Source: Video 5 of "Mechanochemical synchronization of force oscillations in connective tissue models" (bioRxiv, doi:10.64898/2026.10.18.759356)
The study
The authors embed multicellular spheroids of primary human and mouse fibroblasts in 3D collagen gels, follow how the cells deform the surrounding matrix over about a day, and test which signals and cell structures are involved.

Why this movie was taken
It extends the basic description from breast cancer-associated fibroblasts to another primary cell type. One spheroid made from 4000 untreated primary human hepatic stellate cells sits in a 1.2 mg/ml collagen I gel. Single brightfield panel at the spheroid's equatorial plane, no fluorescent marker. The large dark round body is the spheroid; the small dark dots are 4 µm beads embedded in the gel, so their movement reports matrix deformation. The caption says one image every 5 min over 24 h; the printed clock (h:mm:ss) runs from 0:00:00 to 19:56:00, which does not fit exactly, so the frame interval is unsure. The movie was identified from its label and file order. Scale bar 200 µm.

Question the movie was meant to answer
How do the spheroid and the beads in the surrounding gel move over time, in which direction, and does the movement change in character during the recording?

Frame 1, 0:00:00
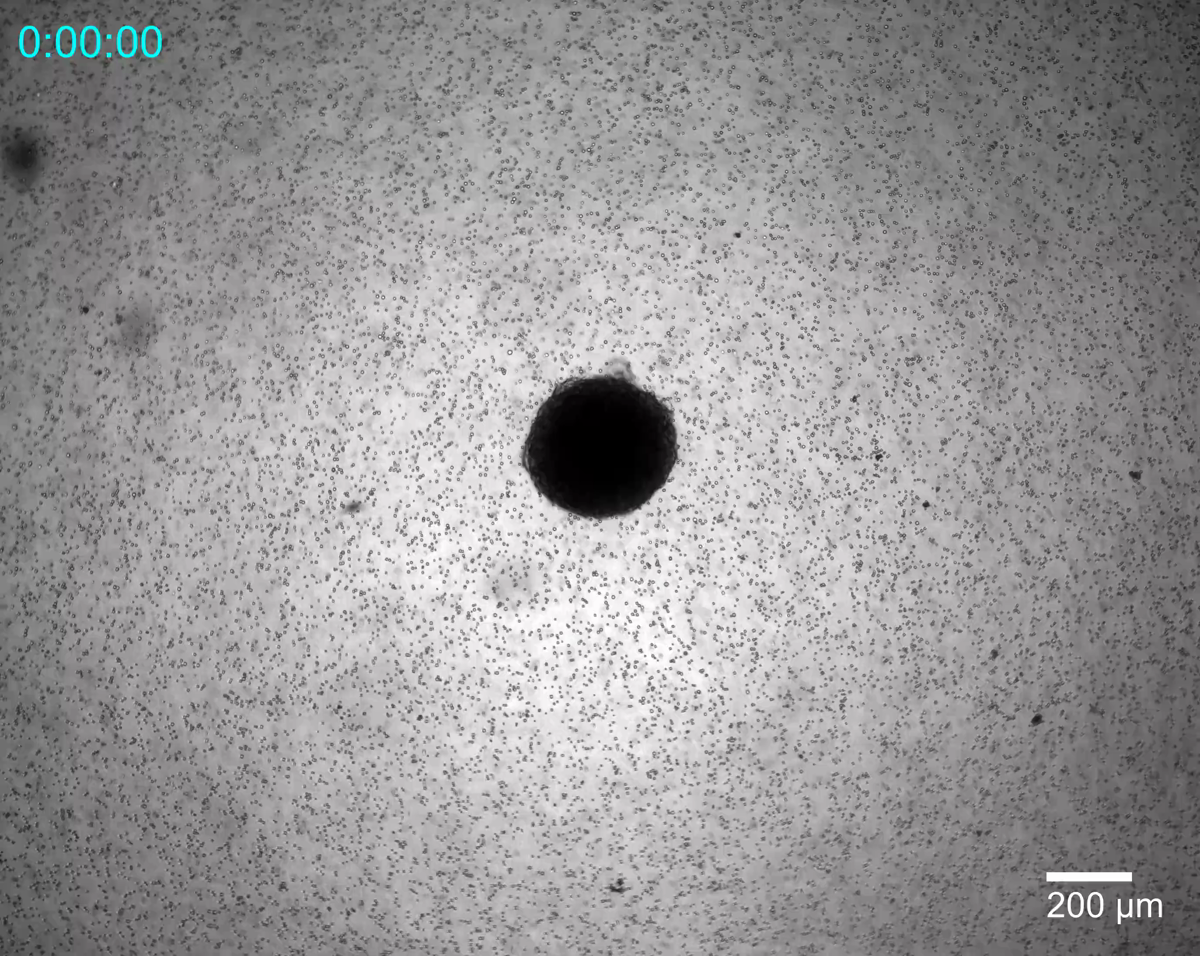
About 4000 primary human hepatic stellate cells, the liver's collagen-depositing and scar-forming fibroblast-like cells, have packed themselves into one spheroid roughly 350 µm across, dense enough to block nearly all transmitted light. Collagen I fibrils surround it as a soft, fibrous network that brightfield does not resolve, so the embedded beads stand in for it. In other work, activated stellate cells and fibroblasts grip collagen through integrins and pull with actomyosin, drawing fibrils inward. Because the fibrils stiffen and align under tension, such pulling can carry over many cell diameters. The recording tests whether this collective pulls the gel in, pushes it outward or switches between these, and whether spheroid size or cell invasion changes alongside.

At this starting point the cells form a compact, nearly round body with a slightly bumpy rim of individual surface cells, and none has visibly extended a process or crawled into the gel. A small translucent tuft at one edge is probably a few loosely attached cells or shed material. The beads lie scattered right up to the spheroid surface, with no obvious radial tracks or crowding, so the matrix shows no visible remodelling yet. A single frame cannot exclude tension already present; only bead displacement will reveal new force.

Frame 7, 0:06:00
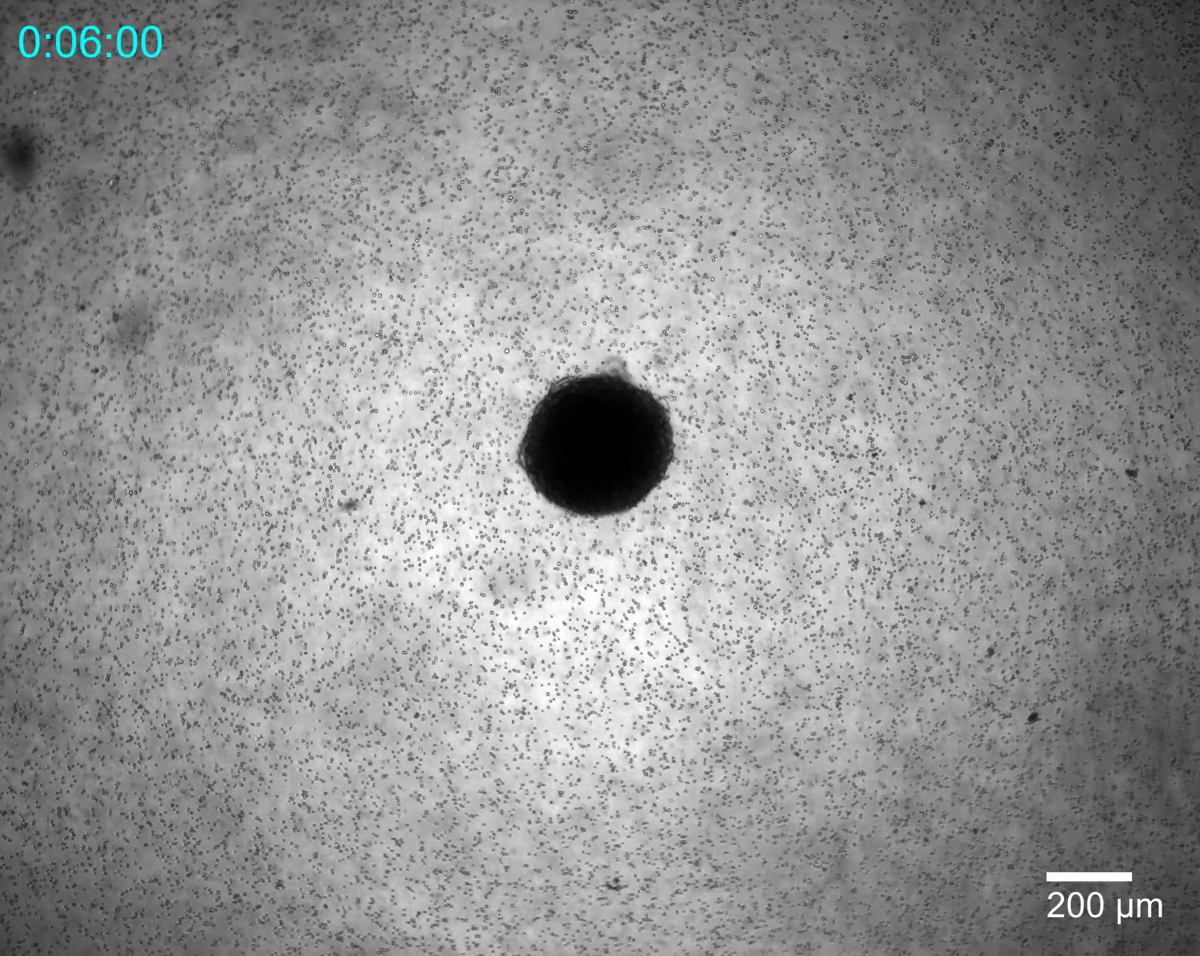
The stellate cells already appear to draw the collagen inward in these first six clock minutes. Most of the visible movement is shared: spheroid, beads and distant debris shift together by about 9 µm in one direction, over successive steps rather than in a single jump, which fits the stage or whole gel settling. Once that drift is subtracted, beads on every side still converge on the spheroid, by about 2 µm near it and less than 1 µm toward the edge of the field. A pull that fades with distance from the cell mass is what traction predicts and uniform drift cannot produce, although some relaxation of the freshly set gel could add to it.

The spheroid keeps its size, and no surface cell has clearly sent a process into the gel. The rim cells look slightly crisper, but a small focus change could explain that. Outer cells probably grip collagen through integrins and load it with actomyosin without needing long protrusions; brightfield cannot show either.

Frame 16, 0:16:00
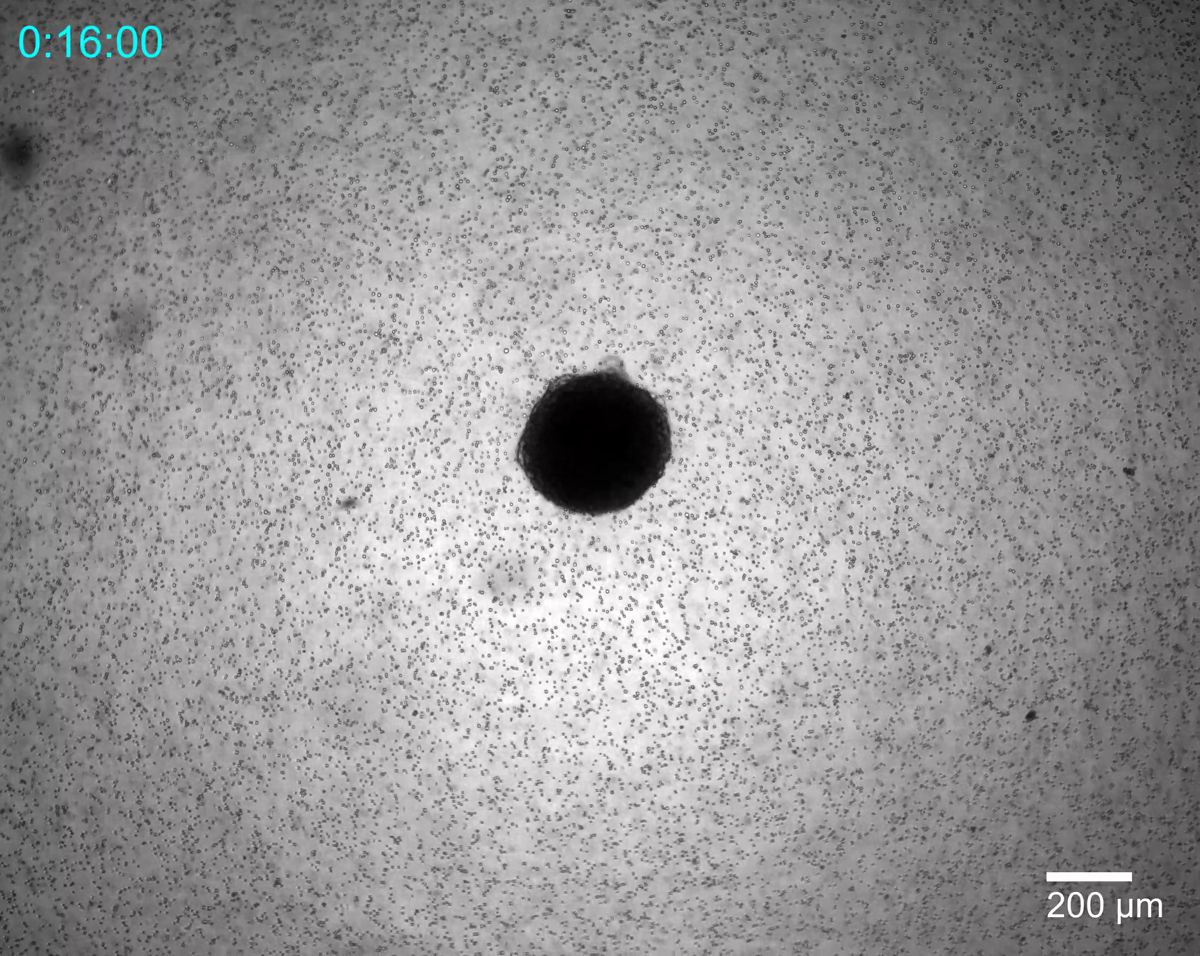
The stellate cells keep pulling the collagen inward at the same pace as in the first minutes. The whole field still drifts, by about 6 µm in much the same direction, but opposite sides no longer move alike: beads beside the spheroid on the side ahead of the drift hardly follow it, while those on the opposite side move several micrometres farther. Without the drift, beads near the spheroid have moved inward by a further 3.5 µm on average and distant ones by about 1.3 µm. The steep fall with distance suggests that the gel around the cells is still soft and little strained, so force does not yet reach far.

The spheroid keeps its diameter, and its rim cells remain packed without visible processes in the gel. Early traction therefore needs neither compaction of the aggregate nor invasion; rim cells pulling on neighbouring fibrils would suffice, though the cells' grip itself is not visible. The sharper-looking tuft need not mean that cells there have moved, since focus or image quality could account for it.

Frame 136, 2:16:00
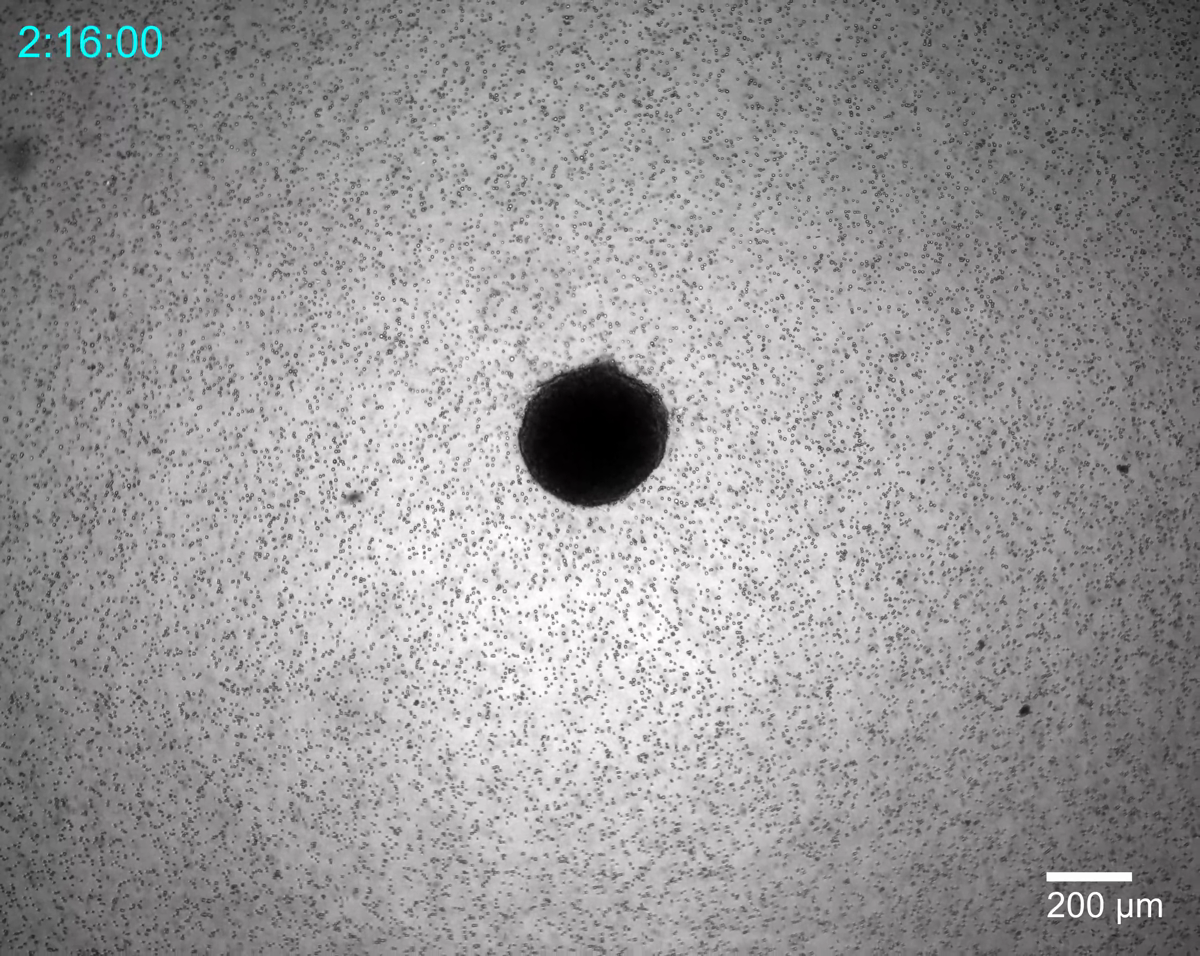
The stellate cells have kept pulling the collagen inward for two clock hours. Beads above the spheroid descend toward it by about 20 µm while matrix on the opposite side rises, and debris roughly 600 µm to one side and over 1 mm to the other converges on it by about 10 to 15 µm. Uniform drift cannot bring opposite sides together. The pull is strongest at first, about 20 µm per clock hour near the cells, and settles to roughly half that by the second hour, perhaps as slack fibrils are taken up and the strained gel resists more. No sudden jump interrupts it.

The spheroid itself moves about 20 µm, partly with the remaining drift. It narrows by only 1 to 3%, so most of the gel movement does not come from shrinkage of the cell mass. Surface cells are probably gripping fibrils through integrins and reeling them in with actomyosin, while tensed collagen carries the pull outward. Beads crowd at parts of the rim, and the translucent tuft has flattened against it. A short process may be emerging on one flank, but no cell has clearly invaded.

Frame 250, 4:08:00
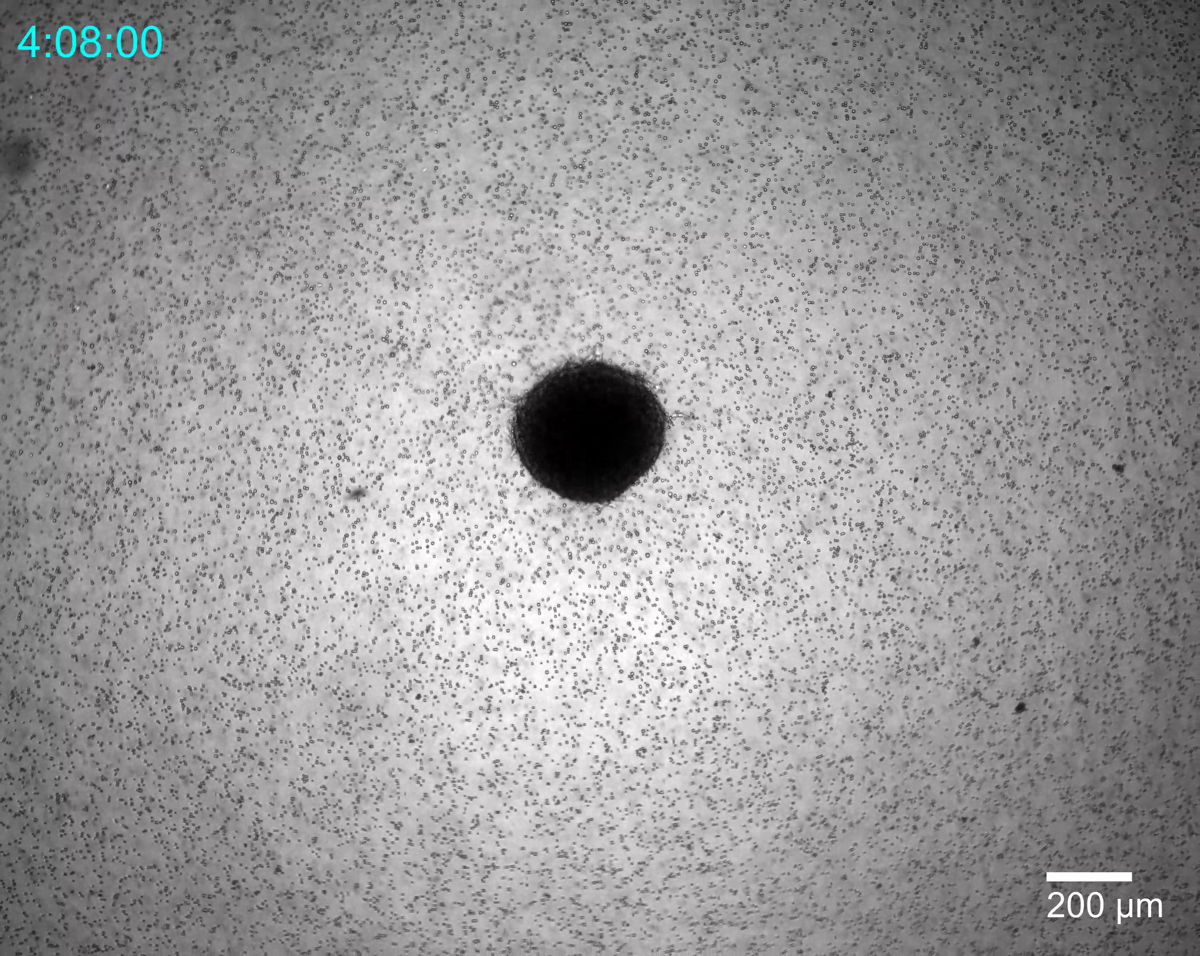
The stellate cell collective lets go of the collagen for the first time at about 3:20 to 3:26, then pulls again. After hours of steady inward motion, beads all round the spheroid move outward together by about 2.3 µm near it and 1.5 µm far away, the cell mass swells by a few micrometres, and the matrix is back where it was by about 3:36. An outward step on all sides at once, weaker with distance, is not drift. Probably many cells lost actomyosin tension nearly together and the stretched gel recoiled; a brief active push would look similar. Over the whole interval contraction still wins, with debris on opposite sides converging by roughly 8 to 10 µm each.

The cell mass broadens by only about 5 to 8 µm along its wider axis while its lower edge rises, so gel contraction does not depend on the spheroid shrinking. Its smooth rim becomes fuzzy and bristly, with short spikes on its two sides and top from about 3:12 onward. These are probably protrusions gripping collagen, though gathered beads and compacted collagen could contribute to the fringe. The tuft has blended into the rim, and no cell has clearly detached and invaded.

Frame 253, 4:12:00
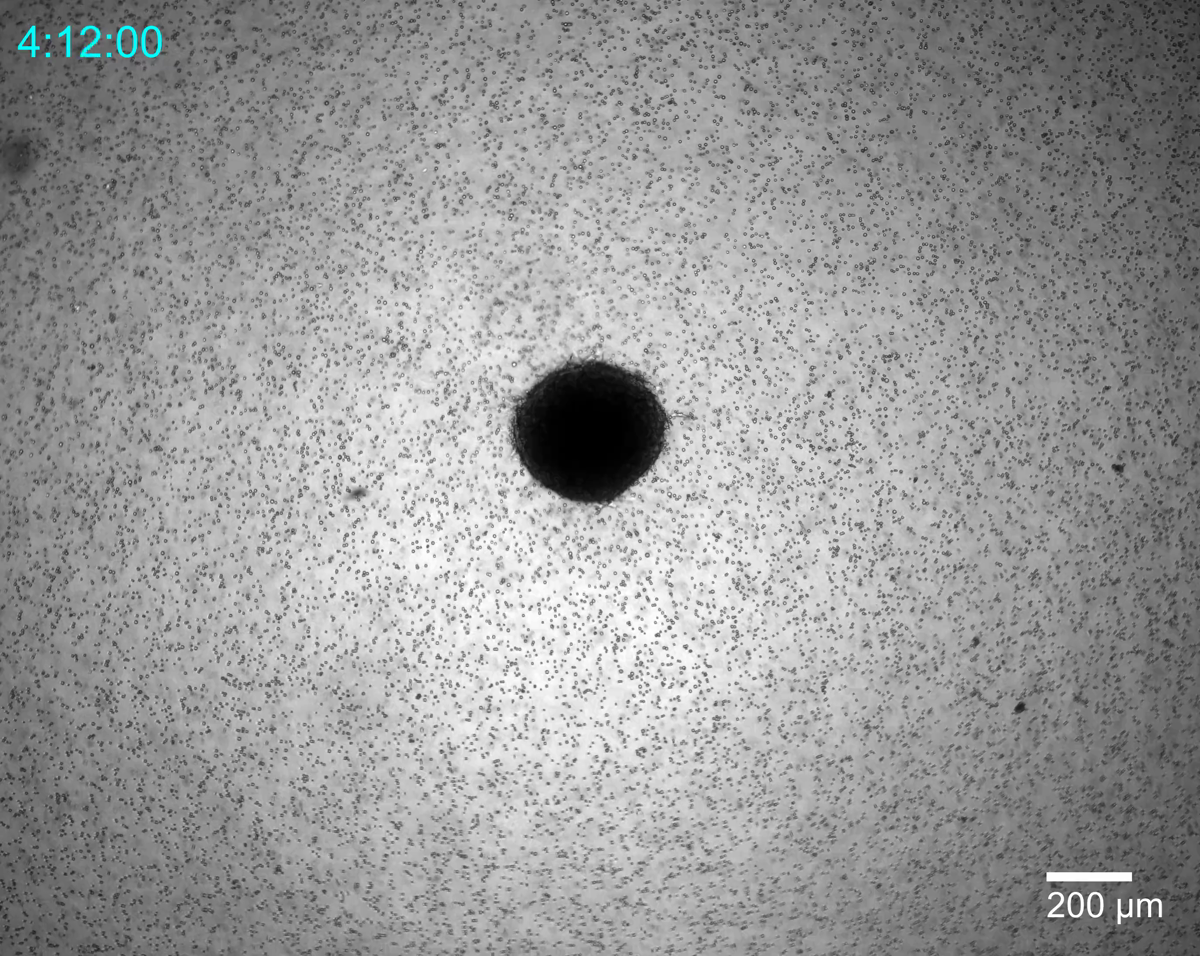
The stellate cells go on pulling the collagen, by about 1 µm from all sides in these four clock minutes. Beads left and right of the spheroid and above it each move slightly toward it, the distant ones only a little less than the near ones, and the cell mass keeps its size and flattened outline. The step is tiny, but it is in the same direction as before and somewhat brisker than the average since 2:16. That argues against recoil or an outward push here and fits tension still being rebuilt or maintained.

The bristly fringe persists. A slender process on one side of the spheroid and a short one at its lower edge still reach into the gel, with slightly altered contrast. These are probably protrusions that extend, grip and retract while the bulk matrix barely moves, but the uneven change in illumination here makes such small differences unreliable. No cell has detached into the collagen.

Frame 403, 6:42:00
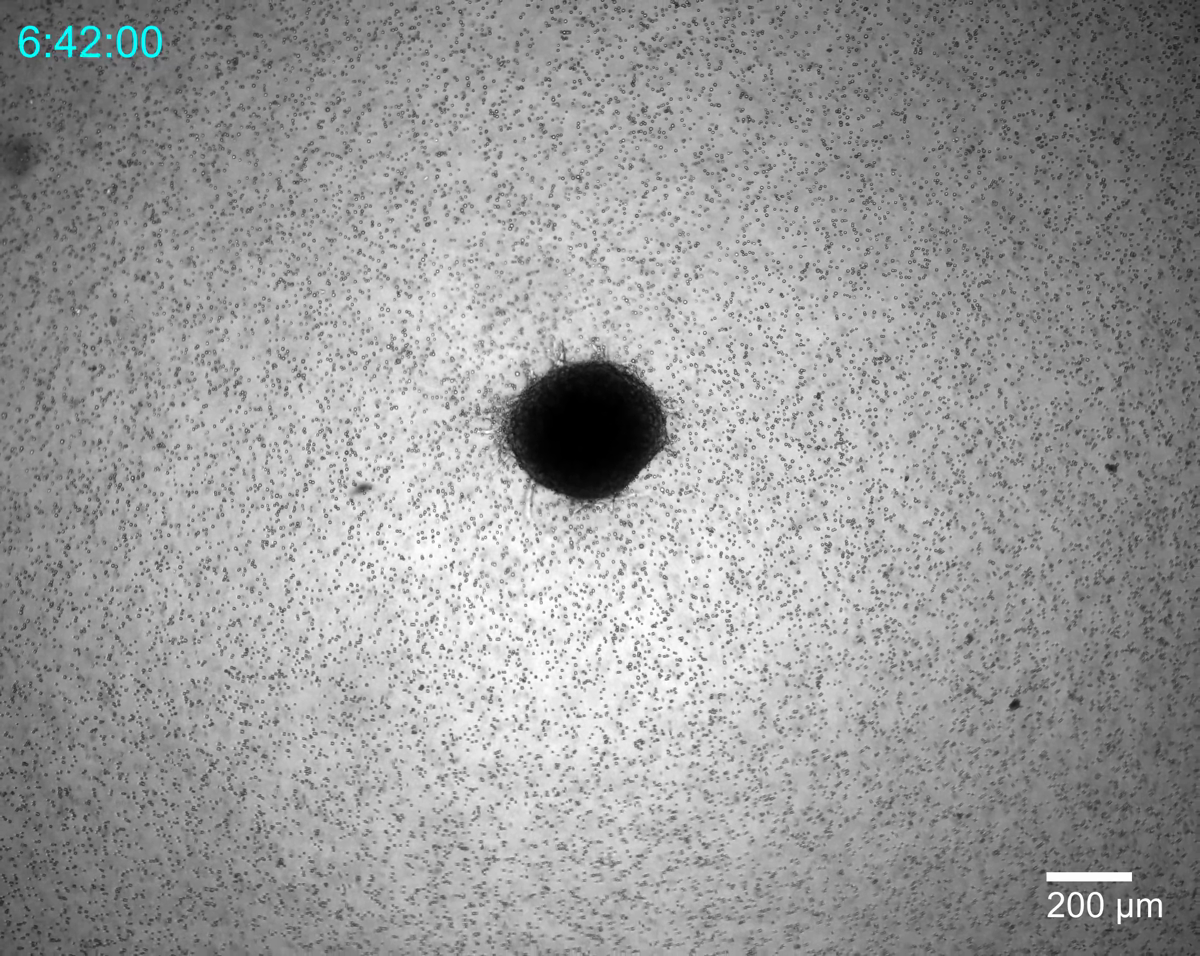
The stellate cells release and regain their hold on the collagen twice more while their processes start growing outward. At 4:20 to 4:26 the matrix springs out by about 4 µm near the spheroid, and at 5:42 to 5:52 by about 6 µm, each time on all sides and within one or two images of each other. Most of the loss is recovered within about 15 to 20 clock minutes, and slow contraction then resumes. The releases are larger than the one before 4:08, as would be expected if more tension is now stored in the gel. Net movement is still inward, about 12 to 15 µm for debris on each side, including pieces more than 1 mm away.

The fringe thickens first on one flank, from about 5:02 to 5:28. Distinct spikes then rise from the top, and a slender process about 70 to 80 µm long reaches down from the lower flank. The earlier process on the opposite flank is no longer distinct by about 6:16; it may have retracted, been absorbed into the fringe or left focus. These extensions are probably elongated cells following collagen aligned by the traction, which would make this early invasion, although none has clearly detached. The dense body flattens slightly rather than shrinking evenly.

